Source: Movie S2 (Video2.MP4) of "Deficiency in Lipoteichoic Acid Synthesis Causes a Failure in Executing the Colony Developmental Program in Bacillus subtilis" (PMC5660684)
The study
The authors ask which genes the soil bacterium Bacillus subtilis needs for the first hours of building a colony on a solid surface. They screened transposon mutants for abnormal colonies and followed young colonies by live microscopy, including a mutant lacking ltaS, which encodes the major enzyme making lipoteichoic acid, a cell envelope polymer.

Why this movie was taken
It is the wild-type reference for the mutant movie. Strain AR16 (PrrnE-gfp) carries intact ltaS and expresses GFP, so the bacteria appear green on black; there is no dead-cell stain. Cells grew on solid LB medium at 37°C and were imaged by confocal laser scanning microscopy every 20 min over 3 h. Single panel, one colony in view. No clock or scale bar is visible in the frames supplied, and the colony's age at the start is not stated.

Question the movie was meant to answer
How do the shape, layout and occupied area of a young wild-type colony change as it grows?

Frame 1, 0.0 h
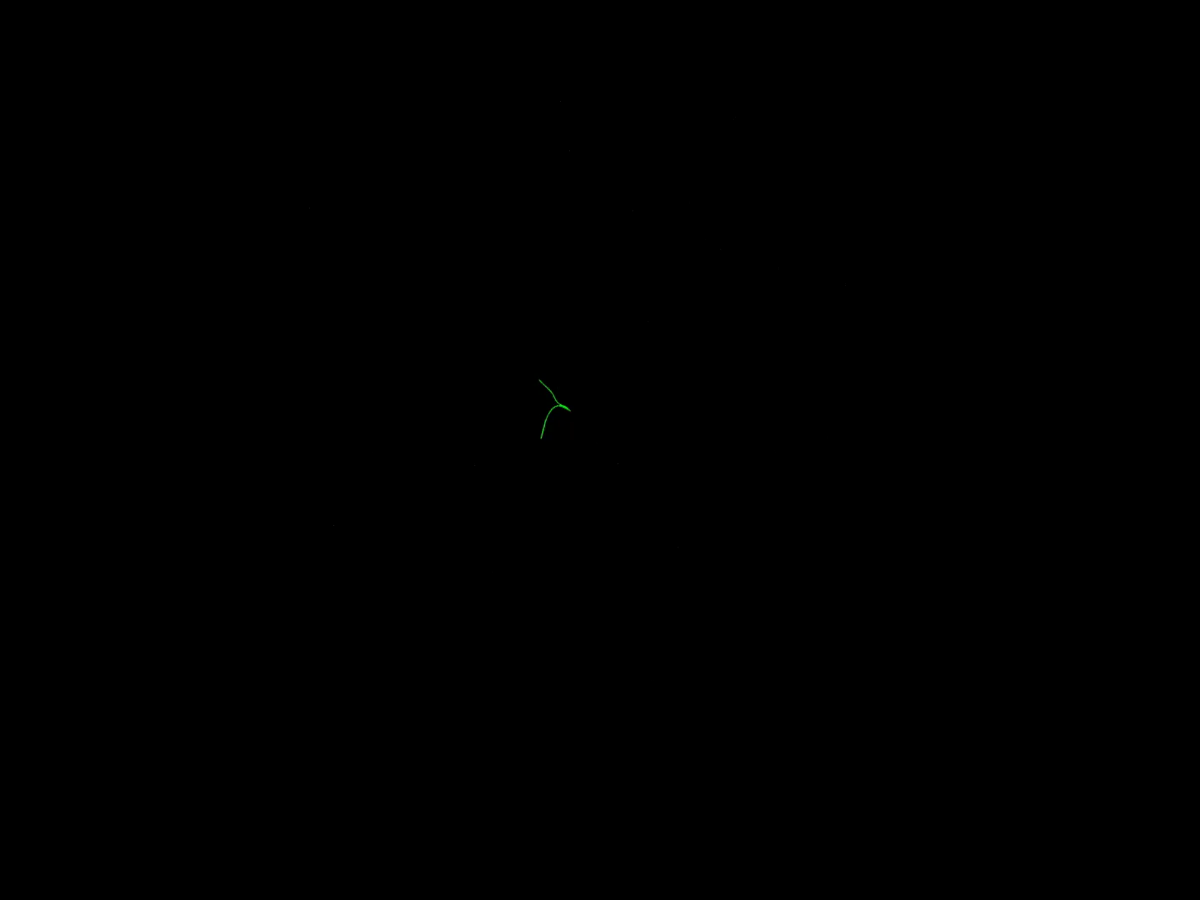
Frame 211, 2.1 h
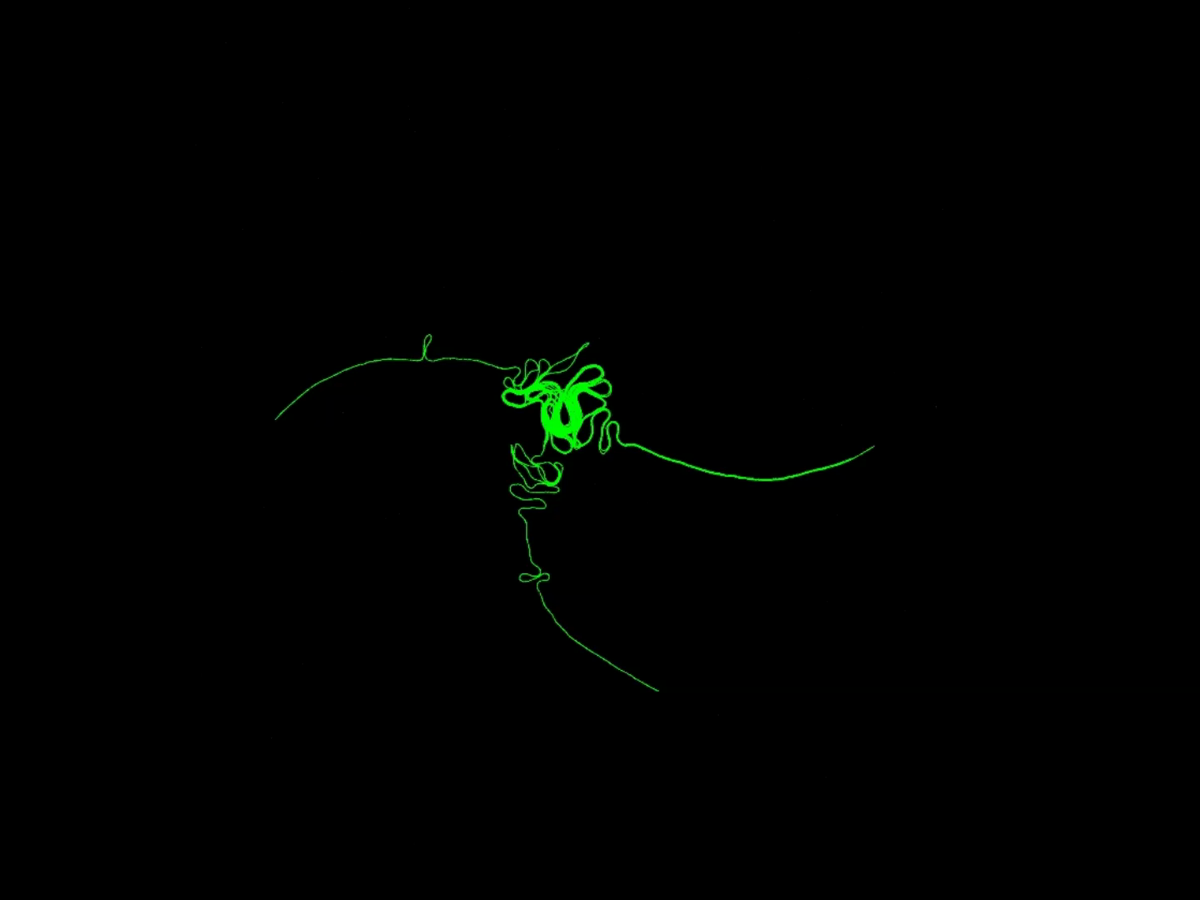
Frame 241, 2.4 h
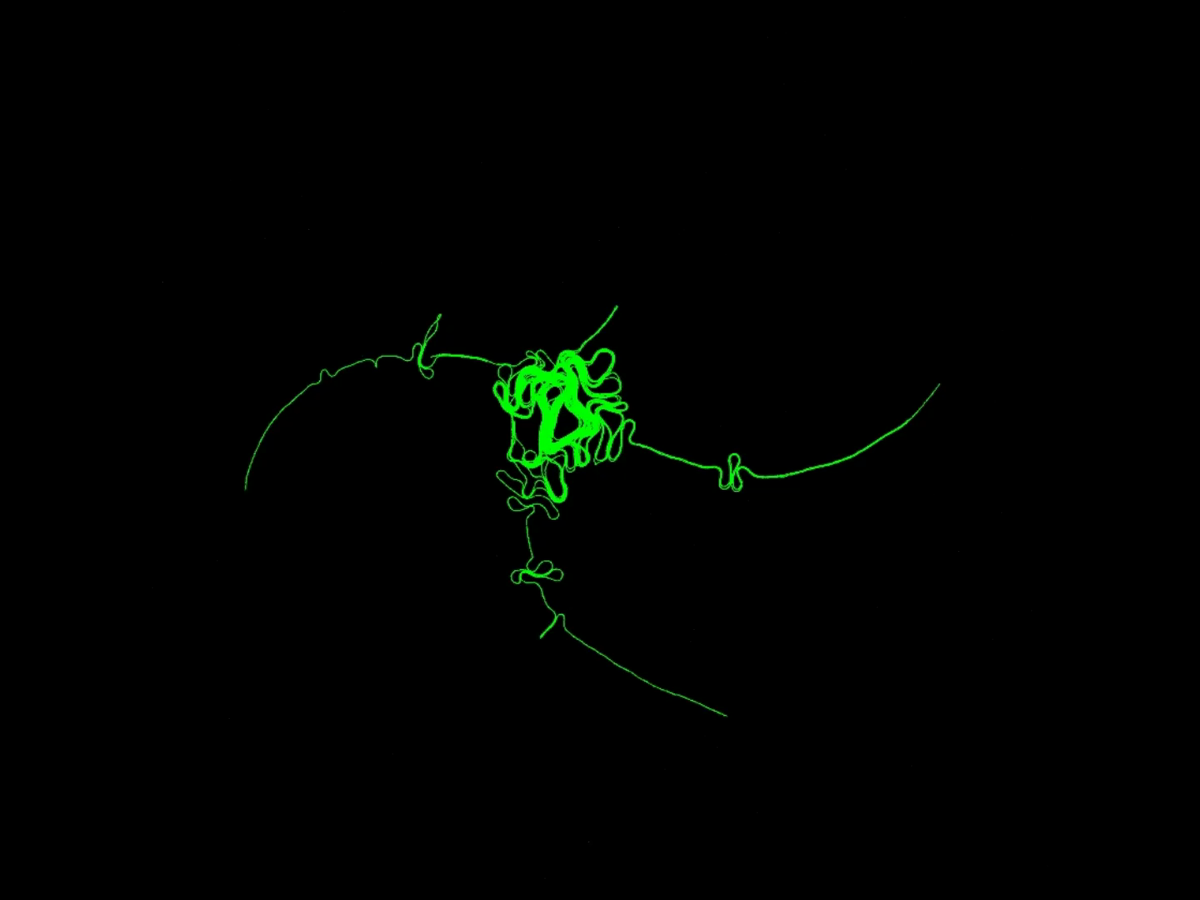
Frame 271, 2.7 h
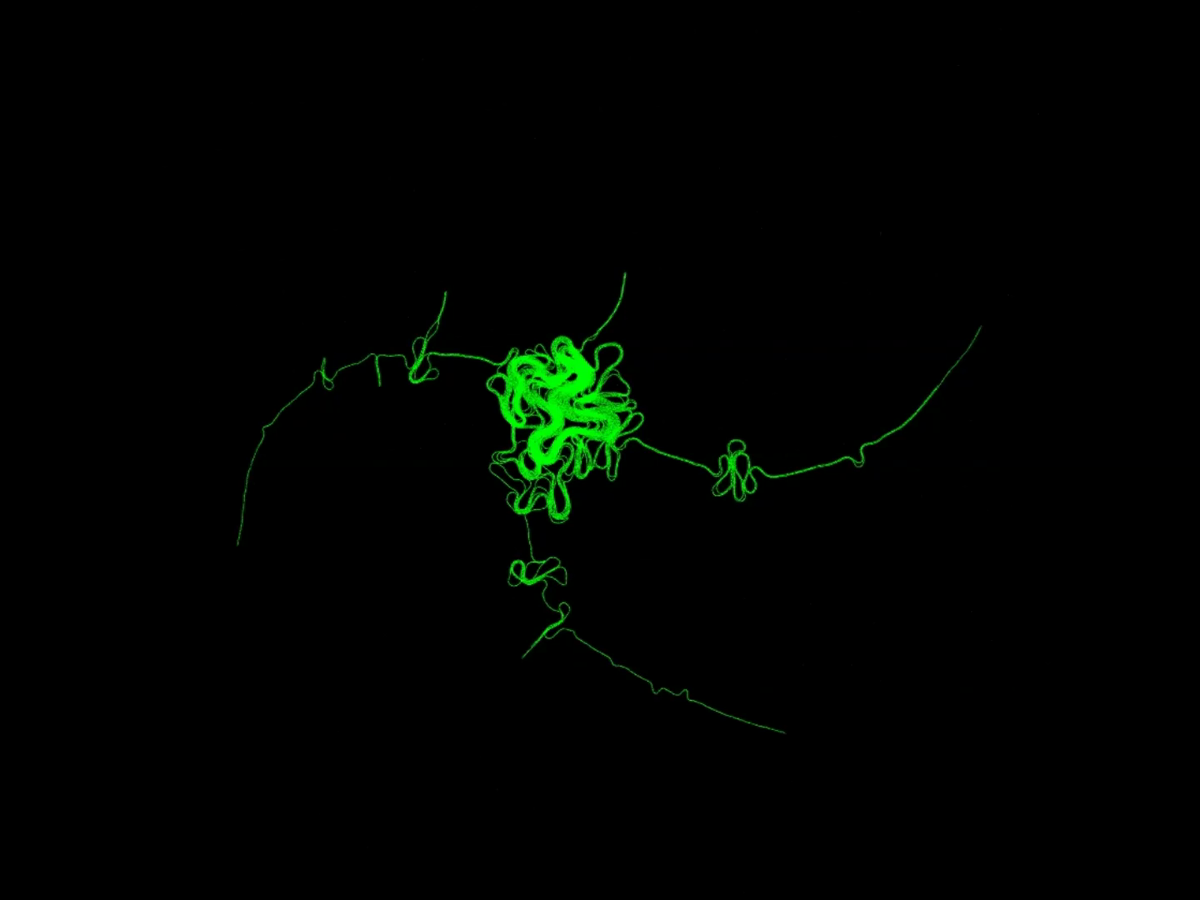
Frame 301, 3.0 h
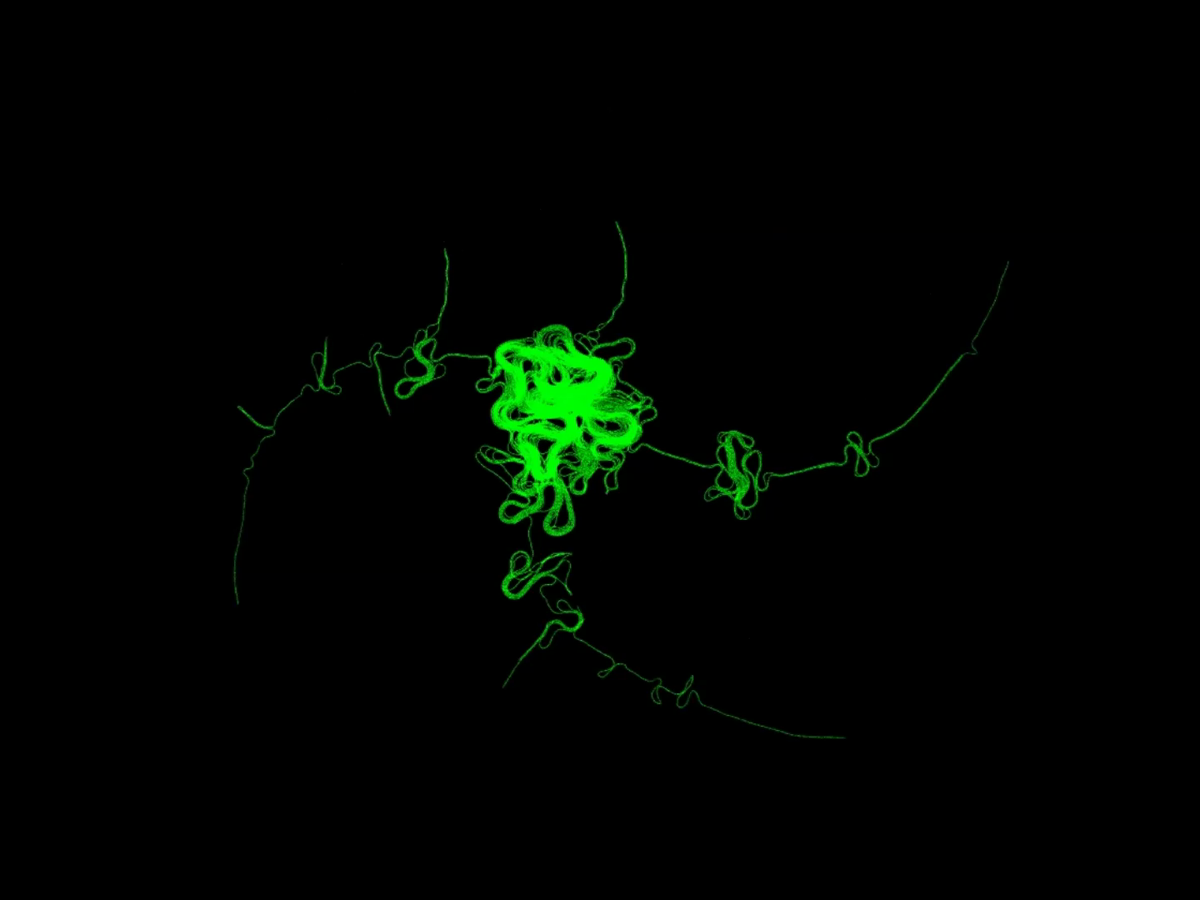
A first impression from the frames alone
All arms, and the longer spikes, turn to the same hand as they extend. Followed outward from the core, the left, lower and right arms all turn left (counterclockwise as displayed). The spike beside the core and the long spike on the left arm bend the same way by 3.0 h. Three arms pointing in different directions cannot share one hand because of a uniform drift or an agar gradient, which would bend them toward one direction. Twist during cell elongation is reported for this species, so rotation against agar could convert molecular handedness of wall growth into colony handedness. The spikes matter because they are probably hairpins without a free end, so turning may not need a free chain end. One colony with three arms could still agree by chance, and true hand depends on whether the image is mirrored.

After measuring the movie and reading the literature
Arms of young Bacillus colonies curve one way
In six filmed young Bacillus subtilis colonies all 15 long chains measured lean to the same side as they grow outward, clearly so in 9, but one published wild-type colony from the same study bends the opposite way on all three arms, so a fixed hand is not proven.

What cannot be settled comes first. Image orientation is not given in the Methods passages read, chain rolling is invisible, and no twist perturbation exists here. A fixed hand also fails in one published wild-type colony: in Fig. 2C all three arms turn right.

A young Bacillus subtilis colony starts as a Y of cell chains. In this wild-type movie all three arms curve left as followed outward. The file contains about 11 images held for 30 frames each. At frame 130 the arms turn only +4, +10 and +9 degrees; by frame 250, +61, +55 and +59. Their tips rotate by 105, 88 and 81 degrees between frames 130 and 310. Mirrored traces reverse sign, so the measure is unbiased, but values below about 10 degrees are noise. The lower arm was even slightly rightward at frame 100. Three of six traced spikes turn clearly left; the long lower-arm spike is nearly straight, so the spike claim was too broad.

Arms bending toward down, right and up in one field rule out a uniform drift or gradient. Across this and five other movies, including ltaS and lytE mutants, 15 of 15 scored arms are positive and 9 of 15 are robust in direct and mirrored traces. All six colonies have at least one robust left arm. Adding Fig. 2C makes it 6 of 7, no longer significant. Several arms are weak and some lost turn with time. By eye, four further supplementary colonies lean left, while ltaS fields in Fig. 4 are mixed.

The Fig. 2C colony flips on all three arms together, which suggests a mirrored picture or a true reversal of hand rather than random bending. I cannot tell which.

What is seen is a common hand within colonies and, mostly, between them. In the Dronpa movie the marked tip-derived segment becomes the arc. The cause is inferred: growing cells may twist and roll the chain sideways. Right-handed twist in B. subtilis is stated in PMC8561393. An intrinsic bend in a flattened helical chain would look similar.

I found no statement of handedness in the source text, though its figures show it. The nearest paper opened, PMC3445799, describes B. mycoides filaments curving right or left by strain. What remains new against it is one-handed bending of single arms in hours-old B. subtilis colonies. I recall older reports of B. subtilis pinwheels but could not retrieve them. I call this a real observation and a new case of a known kind. The deciding test is many wild-type colonies with verified orientation and marked chains.

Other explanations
1. Chance agreement (about 7%). For: few colonies, and Fig. 2C wild type is opposite (6 of 7 overall, p about 0.125). Against: six filmed colonies agree, and four further supplementary colonies agree by eye.
2. Field drift, agar gradient or scan distortion (under 3%). Against: arms bend toward down, right and up in one field; one common direction cannot give one hand. No fiducial-based drift measurement was made.
3. Display mirroring: cannot create a common hand but can reverse it. It is the simplest reading of Fig. 2C wild type, where all three arms flip together; a true reversal of hand between colonies or conditions is equally unexcluded. Methods passages name an LSM700 with 10x/0.45 and do not say upright, inverted or flipped.
4. Other chiral mechanics (about 30% together): intrinsic bend of a helical chain pressed flat, septal asymmetry, or handed buckling at loops. Loop tilt alone is disfavoured by smooth curvature of loop-free traced portions in the main movie (+26 lower at frame 160, +21 right at 190). Intrinsic bend is untested.
5. Arm repulsion or nutrient avoidance: has no hand, so does not predict agreement.

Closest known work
Nearest opened: PMC3445799. B. mycoides chains form filament bundles curving right or left by strain (DX, SIN), with a round B. subtilis 168 colony for contrast; it credits Gause 1939 and Di Franco 2002. Same: one-handed curving of chained Bacillus cells. Differs: other species, bundles, mature hyphal colonies.
PMC8561393 (opened at passages): E. coli colony chirality tied to cell twist and filamentation; cites right-handed twist in B. subtilis. Differs: species, millimetre colonies.
PMC3855686 (opened at passages): chiral B. mycoides colonies straighten under compression.
PMC3309786: could not be opened.
Memory only: Mendelson and colleagues on clockwise and counterclockwise B. subtilis pinwheel colonies, a likely direct precedent; not retrieved. Mamou 2016 not retrieved.
Left as new relative to papers opened: one-handed bending of single Y arms in hours-old B. subtilis colonies, 15 of 15 arms in 6 colonies, hand not absolute.

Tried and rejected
First tracing pass had saturated early frames and a false -25 for the S8 lower arm because the path began in kinks; replaced by a check. Overshot traces (main frame 70 left, frame 290 lower) discarded. Uniform drift rejected. 'All longer spikes turn' rejected: 3 of 6 clear. 'Every arm turns progressively' narrowed: four arms in other movies lost turn with time. Whether spikes are hairpins, and chain rolling, could not be tested. Four literature searches on this phenomenon did not find the direct precedent I recall.

